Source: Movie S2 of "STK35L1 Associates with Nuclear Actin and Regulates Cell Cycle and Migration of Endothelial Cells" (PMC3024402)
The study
The authors examine the function of STK35L1, a Ser/Thr kinase found in the nucleus and nucleolus, in human umbilical vein endothelial cells (HUVECs), using siRNA to reduce its expression and testing several cell behaviours.

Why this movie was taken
It is a gap assay without mechanical cell damage. Cells treated with STK35L1 siRNA (left) and control siRNA (right) were seeded in equal numbers into the two reservoirs of one IBIDI culture insert. Removing the insert (after 8 h per the caption, 10 h per the methods) left a cell-free gap of nominally about 500 µm. The gap was then filmed in complete growth medium at 37°C with CO2. Images are greyscale transmitted light, with no fluorescent marker. The movie opens with a title card. White vertical lines probably mark the original gap edges, but the paper does not say so. One picture every 7 min for 15 h; the printed clock appears to be elapsed time (h:min:s). Scale bar 100 µm.

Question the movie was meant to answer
How do the cells on each side of the gap behave over time, and does STK35L1 siRNA make a difference?

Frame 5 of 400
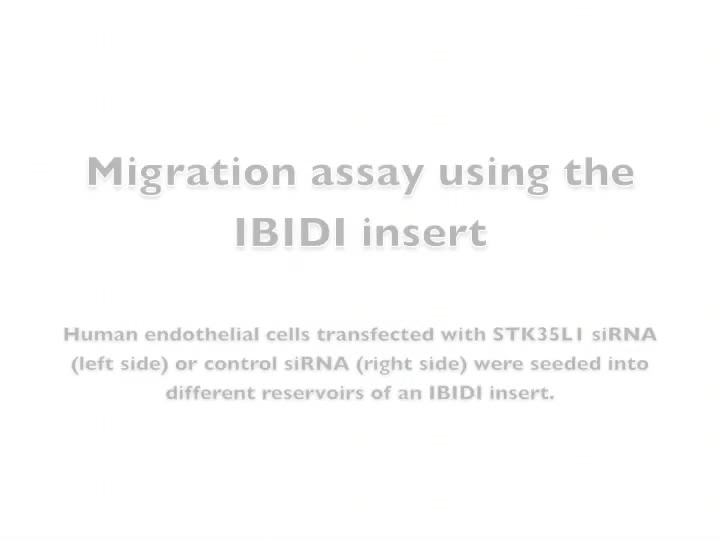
The system is two endothelial sheets facing each other across bare substrate. HUVECs, from the inner lining of the umbilical vein, normally form a flat monolayer held together by VE-cadherin junctions and anchored by integrins. In other endothelial studies, cells given a free edge polarise toward it: Rac and Cdc42 drive actin into lamellipodia, new adhesions grip the substrate, and myosin II pulls the rear forward, while junctions pass the pull to the followers. Because the insert is lifted away rather than a scratch made, little debris or damage signalling should contribute, so loss of neighbours and open space are probably the main cues, with growth factors in the complete medium supporting movement.

The experiment asks whether this response needs STK35L1, a kinase of the nucleus and nucleolus. Such a location suggests an indirect influence, perhaps through gene expression or the cell cycle, rather than action at the leading edge. Knockdown and control cells share one dish and medium, so each front can be compared directly, although division, attachment or survival could also alter the advance.

No cells are visible yet: this title card only assigns STK35L1 siRNA to the left and control siRNA to the right, so the starting state of both sheets remains unknown.

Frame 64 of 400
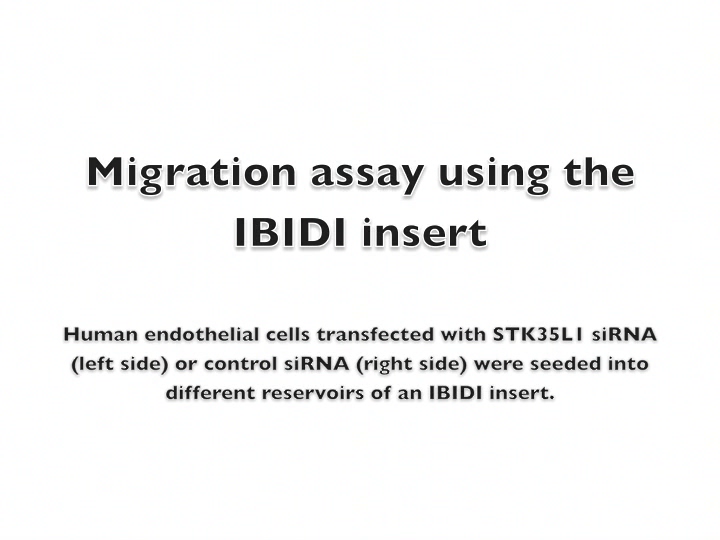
The endothelial cells have still not been shown: the title card stays up throughout, so neither sheet's starting density nor its edge can be judged, and no biological time can be read from this stretch.

The card does confirm that knockdown and control cells were seeded into different reservoirs. Each population therefore probably attached and formed its contacts apart from the other, and the two came to share medium and secreted factors only once the insert was lifted. A difference between the fronts would then more likely reflect the cells themselves than their surroundings. Equal seeding does not guarantee equal sheets, though. If losing STK35L1 altered attachment, spreading or survival during the hours before removal, the knockdown side could begin sparser, with fewer followers behind its edge. The first cell images therefore need checking for matched confluence before any difference in advance is read as a difference in motility.

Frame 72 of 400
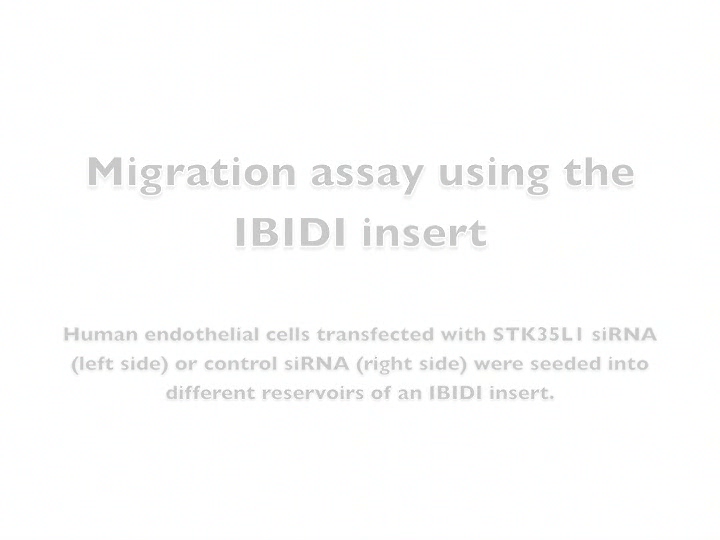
Neither endothelial sheet has come into view: the title card is only fading out, so this interval says nothing about how the STK35L1-depleted or control cells behave, and no biological time can be assigned to it.

When the cells do appear, motility and proliferation will need separating. An endothelial front can advance because its cells crawl, because they flatten and spread as crowding is relieved, or because division behind the edge adds cells. Cultured HUVECs typically take about a day or more to double, so over a 15 h recording in growth medium division could contribute, but early advance should come mostly from spreading and crawling. A difference between the two sides in the first hours would therefore point toward motility or spreading, whereas one that emerges only late could also reflect an effect of the knockdown on the cell cycle or survival.

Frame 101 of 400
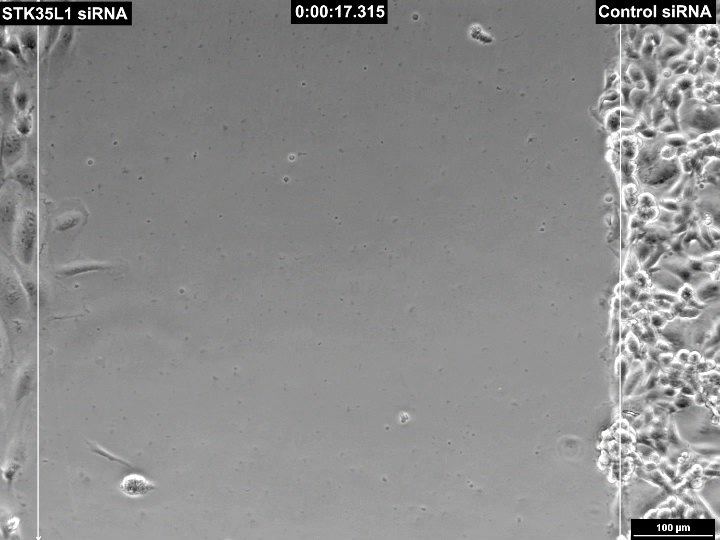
The two endothelial populations start from visibly different states. The control cells are packed, many still rounded or heaped in clumps whose bright phase halos mean thick cells, while the patches between the clumps hold large, thinly spread cells. The STK35L1-depleted cells are mostly flatter, with more room around each, although only a narrow strip of them is in view. My opening picture of two flat monolayers therefore fits neither side well.

Depletion may have left fewer attached cells, giving the survivors space to flatten, or may have promoted spreading directly; uneven seeding or clumping could look the same. A few knockdown-side cells, one broad and others spindle-shaped, already lie beyond the line. With the clock at only 17 s, they got there before filming, perhaps by early crawling or leakage under the insert.

The lines stand about 730 µm apart by the scale bar, wider than nominal. Crowded control cells could advance partly by flattening, so early differences will not measure crawling alone, as I had suggested.

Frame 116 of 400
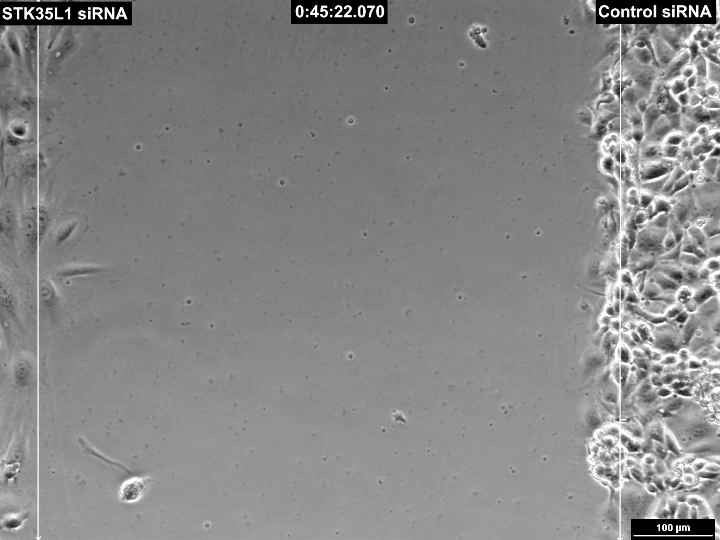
The control cells answer the free edge first by spreading. By 45 min, thin lamellae and a few fine processes reach roughly 20–50 µm past the line, while the thick, bright clumps along the edge have barely advanced. Protrusion ahead of mostly stationary cell bodies fits Rac- and Arp2/3-driven actin assembly gripping new substrate, with little net migration yet. Behind the edge, control cells are shifting and flattening, so relief of crowding probably contributes.

The STK35L1-depleted cells are not inert: one or two near the line have edged toward or over it, and the isolated cell's process has lengthened slightly. Yet the spindle cell ahead of them has hardly moved, and no continuous lamellar front has formed. Already flat cells have less spreading left to do, so this early difference cannot yet be called a motility defect.

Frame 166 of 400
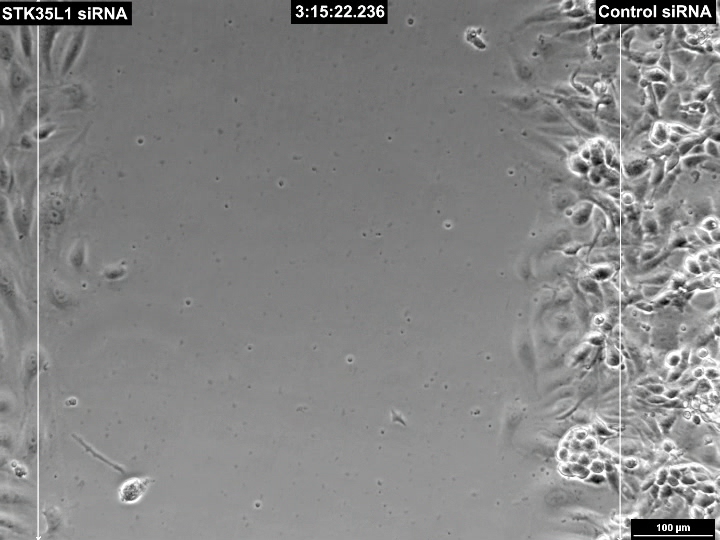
The control cells have gone from spreading to migrating. Flat cells with visible nuclei now lie beyond the line, and by 3:15 the leading edge reaches about 100–130 µm past it, a fairly steady gain of roughly 30–35 µm/h. Carrying the nucleus forward probably needs myosin-driven rear traction as well as protrusion. The rounded clumps move forward only about 30 µm without dispersing, while spread cells pass around or beneath them; they may be passive cargo. One edge cell rounds up around 2:00, then respreads with long processes by 2:45, through either division or transient detachment.

The STK35L1-depleted cells also crawl: several near the line shift inward by roughly 20–35 µm, and the spindle cell I called nearly stationary moves forward while shortening. Their advance is patchy, scarcely passing the line in the lower field, and the isolated cell's body stays put. Depletion thus accompanies slower advance without abolishing motility, but the control side's higher starting density, and the push from crowding, remains a competing explanation.

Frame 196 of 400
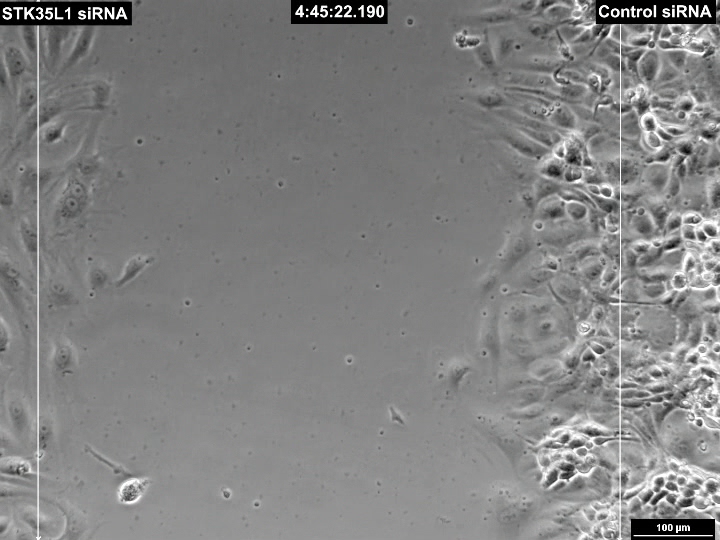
The control sheet keeps migrating as a broad front, led by flat cells at about 30 µm/h: one leader carries its nucleus some 40 µm forward, trailed by elongated neighbours that probably stay mechanically coupled to it. Lower down, another leader breaks contact and speeds up late, ending about 200 µm past the line, so cohesion is not absolute. Crowding continues to relax. The upper clump loosens and cells around it flatten, so "without dispersing" no longer fits that one; the lower clump stays together as it shifts about 25 µm.

Some STK35L1-depleted cells move nearly as far. One cell crosses the line and covers about 40 µm, mostly in the first 45 min, and a neighbour extends a broad lamella. The isolated cell stays put as its process shortens. Depletion therefore spares protrusion and bouts of crawling; the lag may reflect less sustained movement or simply fewer cells feeding the front, consistent with its lower starting density.

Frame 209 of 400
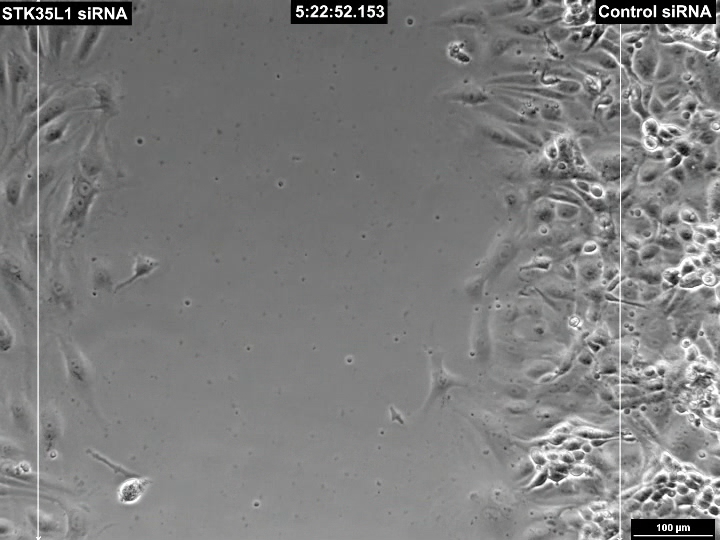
The control sheet keeps crawling, but its leaders now behave differently. Near the upper edge, an elongated leader carries its nucleus about 20 µm forward, mostly after 5:00, with aligned followers behind it and its thin front reaching about 200 µm past the line; a broad flat cell beside the lower clump extends its lamella about as far. The separated lower leader advances about 15 µm by 5:00, then nearly stalls as it becomes star-shaped. Its several protrusions probably compete for Rac activity and adhesion, so its late burst was not sustained. Between these leaders, cells stretched along the edge still shift outward 10–20 µm. Behind them, the upper clump keeps shrinking into the sheet, and one small cell rounds up without showing whether it is dividing or detaching.

STK35L1-depleted cells mainly change shape: the broad cell narrows, a lower cell elongates and moves roughly 15–20 µm, and the forward spindle cell fans out its front while gaining only about 10 µm. Protrusion and polarisation persist, so the lag may lie in turning them into steady displacement, though sparse followers could still contribute.

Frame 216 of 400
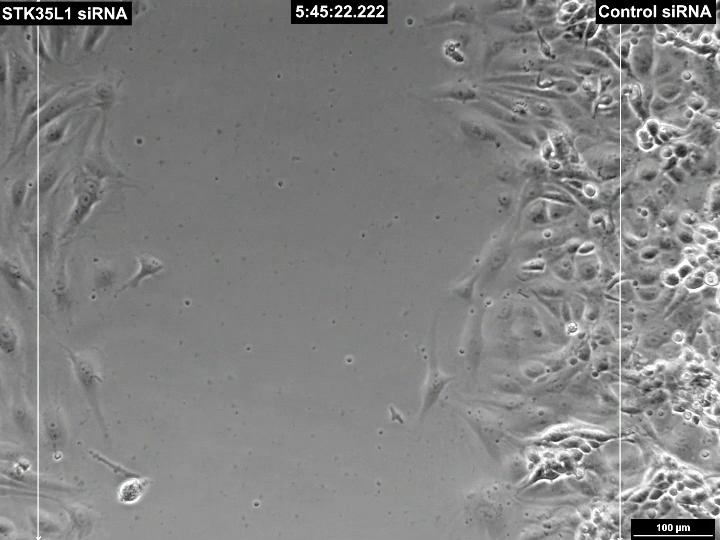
The control front keeps crawling, and its attached leaders remain the most persistent. The upper elongated leader carries its nucleus roughly 15-20 µm forward in about 22 min behind a lengthening process, and the cell just below advances at least as far. Aligned followers keep pace, so tension through their contacts may help hold direction. The separated lower leader resolves its star shape into a spindle, but its long axis lies mostly along the front and it gains only about 10 µm: choosing an axis does not ensure progress into the gap. Behind them, cells in both clumps lose some rounded relief, consistent with continued spreading.

STK35L1-depleted cells polarise and move too. The lower elongated cell advances about 10-15 µm, and near the broad cell a lamella and fine processes reach into the gap. The forward fan-shaped cell gains only a few micrometres, while the isolated rounded cell stays put. These short bouts overlap the slower control cells, so depletion does not block crawling; persistence and follower supply remain unresolved.

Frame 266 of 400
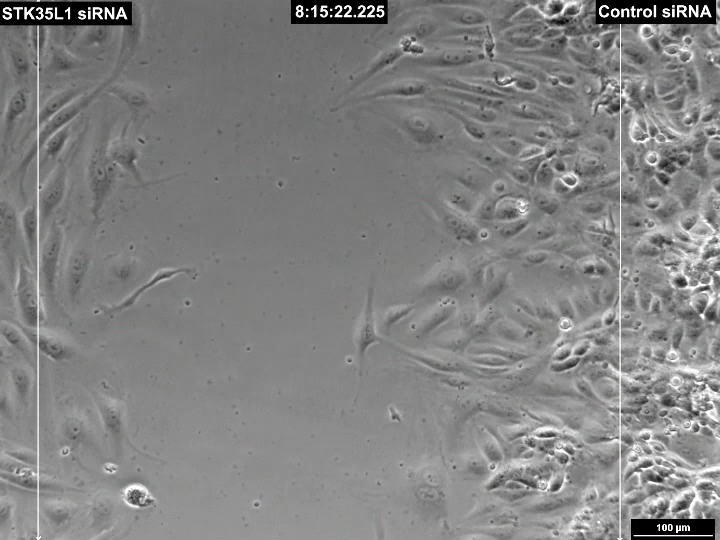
The control sheet keeps advancing, and cells that had lain along its edge now turn into the gap. The upper leader carries its nucleus about 60 µm forward in 2.5 h, trailed by aligned followers. The lower leader gains about 20 µm by 7:00, then nearly 60 µm, although its long axis stays roughly parallel to the front. My inference that this orientation limits progress was too strong. Elongated followers now reach it, so contact has probably been restored. Behind the front one control cell divides: it is round by 7:22, pinches into two by 7:52, and the daughters lie side by side, flattening, by 8:15. The sheet can therefore add cells as it moves. The lower clump flattens as well, feeding spread cells forward.

STK35L1-depleted cells gain less, about 20–40 µm. The forward cell lengthens at both ends, so weak rear retraction may limit its displacement, while a lower cell travels more along the front than inward. The broad cell keeps two nuclei side by side; multinucleated cells also occur in normal endothelium (PMC13362034), so one example says nothing about depletion. The isolated cell loses its process, leaving a fragment. Reduced directional efficiency fits, but sparse neighbours could also remove guidance.

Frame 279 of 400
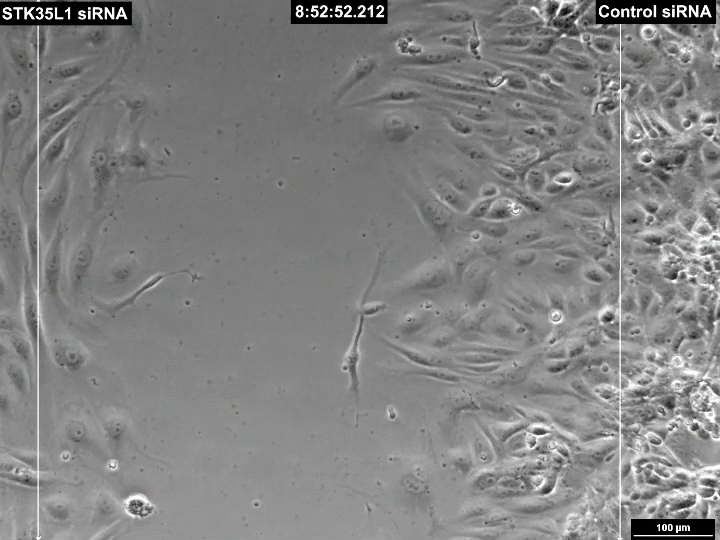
The control front is still driven by leaders that pull their bodies up behind their protrusions. In about 37 min the upper leader carries its nucleus nearly 20 µm forward, the broad flat cell below it gains about 25–30 µm, and the cell above moves its body about 35 µm while its process tip hardly advances. That looks like rear release and myosin contraction drawing the body toward an anchored front. The lower leader slides mostly along the front (about 45 µm, against 20 µm inward) and draws away from its elongated follower, while a smaller cell reaches its trailing process; the contact I inferred is therefore probably transient. Farther back, a cluster of plump cells flattens, which still supplies spread area, and a cell by the line rounds up after 8:37, possibly for mitosis.

STK35L1-depleted cells respond unevenly. One near the line advances about 20 µm, but the forward spindle reshapes its tip with almost no body displacement. It is already isolated, so crowding cannot explain its stall directly; strong rear adhesion or weak contractility might, though one cell cannot establish a depletion effect.

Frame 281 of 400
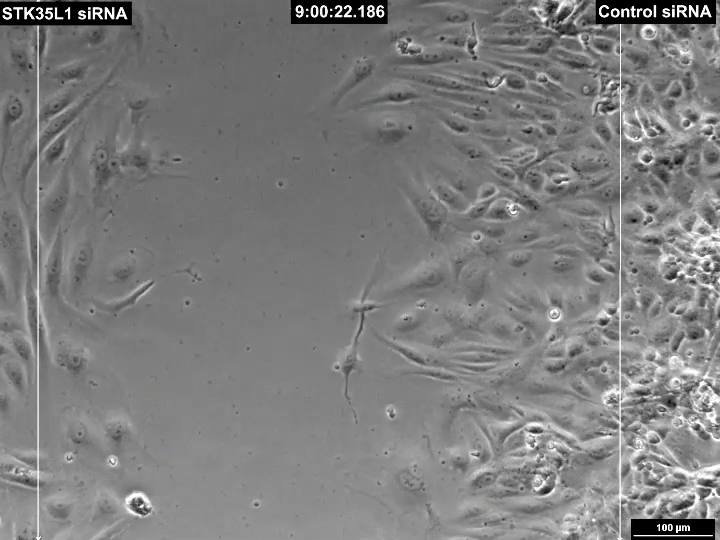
The forward STK35L1-depleted cell abruptly loses its lead as its front process parts. In one 7.5 min step the thin neck behind the branched tip breaks or thins out of sight, and the thick cell front springs back only about 10–15 µm, which leaves it roughly 50 µm short of the tip. The tip keeps its place together with the thin segment behind it, so it was firmly anchored while the neck gave way under tension, probably from myosin. This cell can evidently contract, so weak contractility, which I offered for its stall, is now less likely. Because its rear stays put, a front that cannot hold against a firmly attached rear fits better. Control cells also retract processes, so this is not specific to depletion.

The control front barely shifts over so short a step. The lower leader gains about 5 µm, and the small cell crosses further over its trailing process. The cell rounded by the line has divided: two dark bodies with a bright edge between them now lie where one round cell was 7.5 min earlier. A nearby cell turns bright and ragged, perhaps blebbing.

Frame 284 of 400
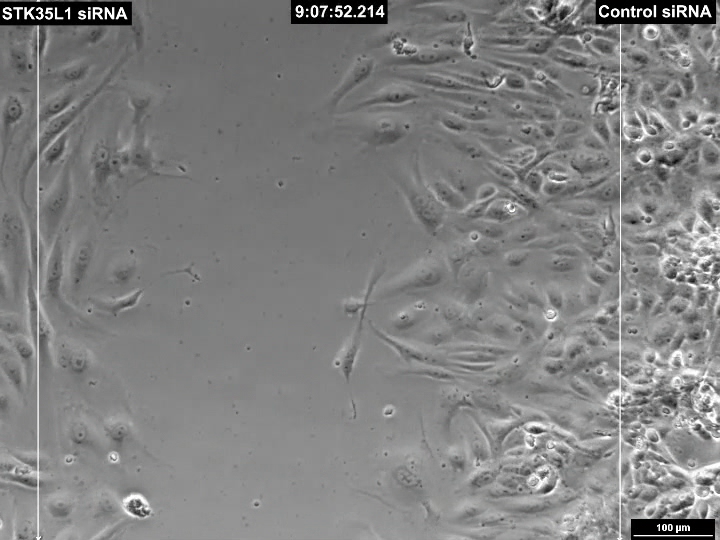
The forward STK35L1-depleted cell is still recoiling, and no more slowly than before. Its front withdraws about another 15–20 µm in 7.5 min, after 10–15 µm in the step before, while its rear stays fixed and its body thickens with small corners at the front. A purely elastic snap should have spent itself at once, so continued myosin-driven contraction probably adds to the release of stored tension. The abandoned tip does not follow, although the near end of its segment creeps some 10 µm back toward the cell, so any remaining thread carries little force and the tip is probably held by its own adhesions. Near the broad cell, another depleted cell's slender process reorganises, so protrusion continues elsewhere.

In the control front, the small cell slides about 15 µm across the lower leader toward the gap. The leader's beaded neck broadens into a smooth spindle as its lower process thins, without clear body advance; the crossing cell may have been constraining the neck, or the leader is simply respreading. The broad flat leader gains 5–10 µm. The two daughters by the line lose relief and begin to flatten next to each other.

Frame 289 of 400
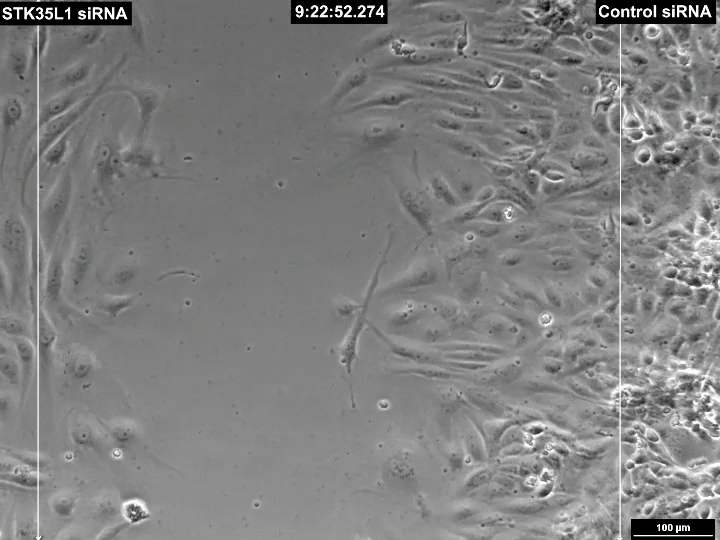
The recoiled STK35L1-depleted cell is losing its tense shape. Its front gives up only another 10–15 µm in 15 min, and its body becomes shorter and flatter with a weaker halo, so contraction is probably giving way to respreading, with no new lead toward the gap yet. The tip it left behind loses its branches and pulls into a smooth arc, while the near end of that segment lengthens about 20 µm back toward the cell along a faint dotted line. The fragment probably keeps some active cortex, and a thin thread may still join the two. Nearby, the slender depleted cell thickens its upper end while its lower processes thin: active remodelling with little net advance.

In the control front, the lower leader extends its upper process about 45 µm along the front over both steps, while its body slides only about 10 µm the same way. The small crossing cell flattens on the gap side, and the broad leader gains about 10 µm. The daughters by the line respread into the sheet. A small bright body behind the front, carried along by the sheet since about 3:00, turns irregular, then rounds again; staying round for six hours without dividing marks it as a dead or loosely attached cell rather than a mitotic one.

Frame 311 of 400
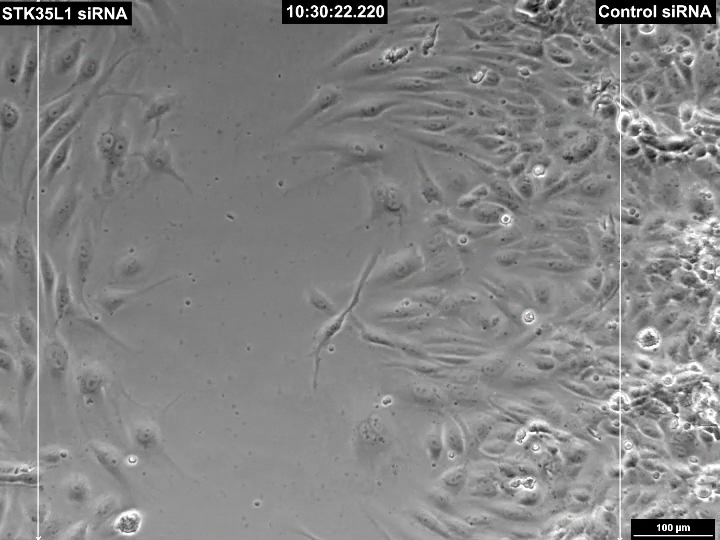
The forward STK35L1-depleted cell recovers its lead by rejoining the process it had lost. The stranded segment keeps lengthening back toward the cell while its tip holds its place, and by 9:45 a continuous thin process again runs some 80 µm from the body to that tip. A surviving thread probably guided the reunion. The cell body still barely moves.

Its neighbours do better: the slender cell beside the broad one gains about 30 µm as it fans out, and two lower cells move roughly 25–30 µm inward. That matches the control leaders' 25–35 µm over the same 68 min, so depleted cells can crawl at control pace for an hour, and the wider lag may come from interruptions and sparse followers.

In the control front, the small cell moves ahead of the lower leader. Behind it, one cell rounds by 9:45 and stays round without daughters, while another by the line blebs, then rounds, possibly dying.

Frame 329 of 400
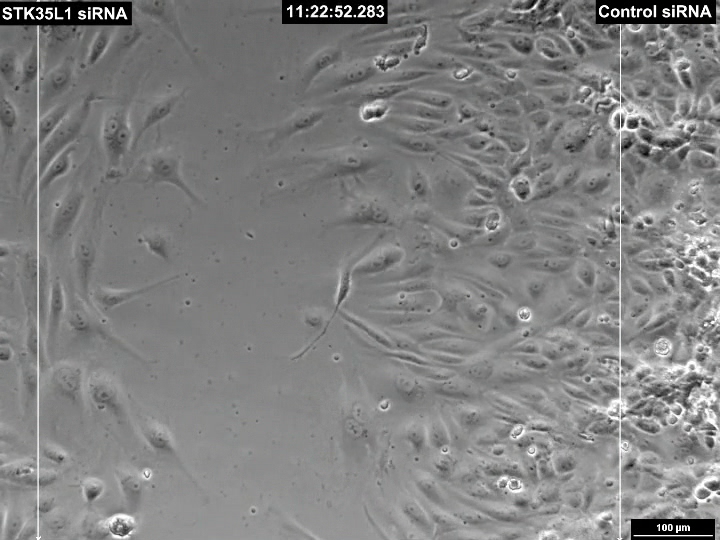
The control sheet still advances, and one of its leaders divides. The upper leader, trailed by aligned followers for several hours, keeps its elongated shape until about 11:00, pulls into a bright round cell by 11:07–11:15, and is two-lobed by 11:22. Mitotic rounding followed by early cytokinesis fits best, though separated daughters are not yet visible. The cell above, which had already drawn ahead of it, now heads this part of the front and gains about 25 µm, so the front does not wait for the dividing cell. Deeper in the sheet, a second cell rounds over the same period. A bright bead-like body that had sat on the sheet for hours gives way to a dimmer oval body, through respreading or a neighbour rounding beneath it. The lower leader slides its body roughly 50 µm along the front with no inward gain, while swinging one process toward the gap.

The STK35L1-depleted cells remain uneven. One flat cell contracts and travels about 30 µm inward, and two lower cells gain about 15 µm. The slender cell drops its rearward process in the last step and aligns toward the gap. The forward spindle's body stays fixed despite its recovered process, so renewed protrusion has not freed its rear.

